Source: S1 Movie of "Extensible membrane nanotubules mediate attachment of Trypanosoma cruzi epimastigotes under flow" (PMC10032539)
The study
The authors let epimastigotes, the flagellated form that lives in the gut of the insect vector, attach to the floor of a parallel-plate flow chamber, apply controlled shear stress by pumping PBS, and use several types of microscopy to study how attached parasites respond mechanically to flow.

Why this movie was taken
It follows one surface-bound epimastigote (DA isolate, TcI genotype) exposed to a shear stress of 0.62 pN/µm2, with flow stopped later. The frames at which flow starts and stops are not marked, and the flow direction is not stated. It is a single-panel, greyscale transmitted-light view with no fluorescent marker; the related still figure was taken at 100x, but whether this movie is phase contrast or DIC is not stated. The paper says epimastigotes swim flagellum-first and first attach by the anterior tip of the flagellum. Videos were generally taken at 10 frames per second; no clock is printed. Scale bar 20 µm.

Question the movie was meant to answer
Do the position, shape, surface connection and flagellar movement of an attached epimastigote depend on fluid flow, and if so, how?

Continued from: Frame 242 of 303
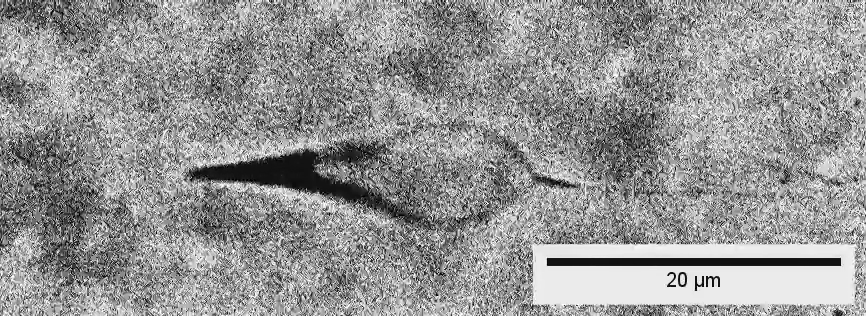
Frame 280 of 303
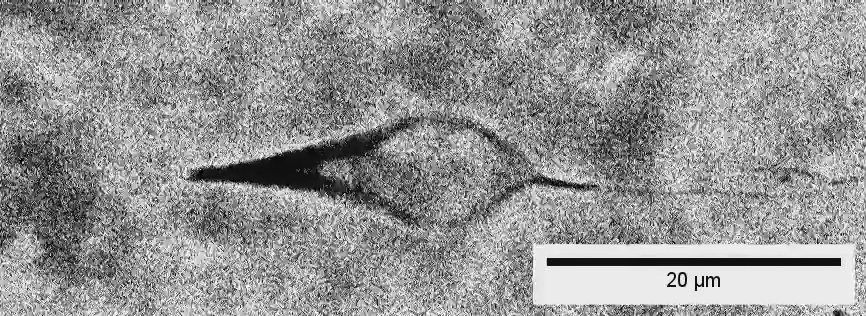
The epimastigote now beats vigorously in place, with almost no net movement of its body over 38 frames. The presumed posterior tip and the neck where the flagellar loop closes each stay within a few tenths of a micrometre, while the body and flagellum between them swing across an envelope about 7–8 µm wide. The fork reaches roughly 2 µm farther back by frame 261, then returns, and the stronger limb changes side, so body involvement fluctuates. Stationary ends suggest a standing-wave-like swing that yields little thrust; rotation of a bowed cell, seen from the side, would look similar.

The flagellar segment beyond the neck lengthens gradually from about 3 to 4.3 µm, mostly after frame 261, while the neck stays still. Flagellum is therefore being redistributed along the axis, from the arc into the straight segment or from out of focus into view; growth is far too slow. The straight filament persists ahead of the tip and has shortened accordingly, since its far end has not moved. Weak residual recoil of a tether would draw the tip forward in this way, and so would a slightly flatter arc.

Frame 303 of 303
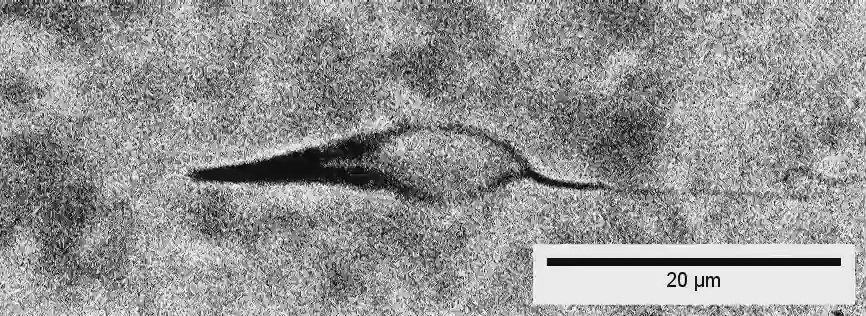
The epimastigote still beats in place, but its swing becomes smaller and lopsided. The presumed posterior tip stays put while the flagellar envelope narrows from about 7.5 to 5.5 µm, mostly by frame 288, as one side draws in toward the cell axis. The stronger limb still alternates sides, so the beat continues; a changed bend bias or a roll could produce the asymmetry. The segment beyond the neck keeps lengthening, from about 4.3 µm to about 5 µm. A flagellum of fixed length reaches farther along the axis when its arc flattens, so no growth is needed.

The straight filament now runs without an obvious gap from the flagellar tip to an end about 14 µm ahead, beside the surface thread, so the tip is its likely origin. Overall, this cell started with a small, fast flagellar beat, lost it as it swung into line and retreated posterior-first on a lengthening filament, then advanced partway and beat strongly. Shear reversibly displacing the cell and suppressing its beat fits, but flow timing and tether composition remain inferred.

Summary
An epimastigote bends through its flagellum and a stiff microtubule corset, while an anterior attachment can hold it in place. At an assumed 10 frames per second, the free flagellum beat as a small, fast blur until about 2.2 s while the body began to swing. Between about 2.2 and 2.5 s (frames 22–25) that beat vanished, the body whipped into line and a single sharp flagellum appeared. The cell then slid posterior-first at 6–7 µm/s, slowed almost to rest near 7 s, crept until about 14.6 s, and yielded faster to about 20 s (frame 201), retreating about 17 µm after frame 24 at a near-constant 30 µm length. From about frame 30 a straight filament, separate from the stationary wavy residue, was detectable along the line of pull, and beads on it moved toward the cell more slowly than the cell retreated. At about frame 196 its outer part disappeared as the retreat accelerated. From about 20.3 s the cell reversed, recovering about 10 µm by 23 s. The flagellum beat visibly again from about 20.8 s and the anterior body from 21.4 s. From 24 s to the end at 30 s the cell beat in place, with the filament running from its flagellar tip. Drag on an extensible anterior tether, followed by recoil and renewed beating, probably explains this sequence.

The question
The movie answers yes, with one inference. Position, shape, surface connection and flagellar movement all change together and reversibly, as expected if each depends on flow. Before the retreat the body is bent and the flagellum beats in a small, fast fan (frames 1–21); during it the cell is aligned, straighter and shows no beat envelope (frames 25–204); afterwards it returns partway and beats strongly (208–303). The connection is a thin filament at the flagellar end that lengthens during the retreat, is about 22 µm long to its visible end at frame 201 and shortens to about 14 µm. Flow timing and direction are not marked here, so they are inferred from the cell's own behaviour. A companion movie of another cell, with the flow state printed on it, supports the inference: switching flow on displaced the cell and switching it off let it come back, twice, and sampled frames show blurred beating loops without flow and mostly a single sharp outline with it. Another companion movie shows a cell sliding posterior-first on a thin filament from its flagellum under continuous shear. The return is incomplete in shape and beat as well as position, the filament's composition is not shown, and this is one cell.

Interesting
1. The tether lengthens mostly near the cell. Between frames 42 and 98 the slim end retreats over 4 µm but a bead on the filament only about 1.4 µm; from frame 146 to 195 the bead moves about half as far as the cell, and then the outer filament is lost. A membrane tube drawn from the flagellar surface, followed by slip or release of its outer anchor, could do this. Neutrophil tethers behave comparably (PMC8230032, PMC4928115). Confidence is high that beads lag the cell, moderate for pay-out, low to moderate for anchor release. Test with a membrane dye, surface-marked adhesion sites and optical-trap force steps.

2. The beat disappears within about 0.3 s as the cell aligns, and returns from the free flagellum into more of the body over about 3 s (frames 208–242). Tension along the flagellum could hold the axoneme straight and then progressively free it, or mechanosensitive signalling could stop and restart it; in demembranated Leishmania, cAMP changes the flagellar waveform (PMC5110981). Confidence is high for the order, low for the cause. Test with high-speed imaging, recorded flow steps and calcium or cAMP reporters, and by pulling cells without flow.

3. Late beating swings the body between nearly stationary ends with no net movement of the body, far more widely than at the start (frames 242–303). Tip restraint may turn a propulsive wave into a standing-wave-like swing, although rotation of a bowed cell could look similar. Confidence is low to moderate. Test with three-dimensional high-speed imaging before and after cutting the tether with a laser.

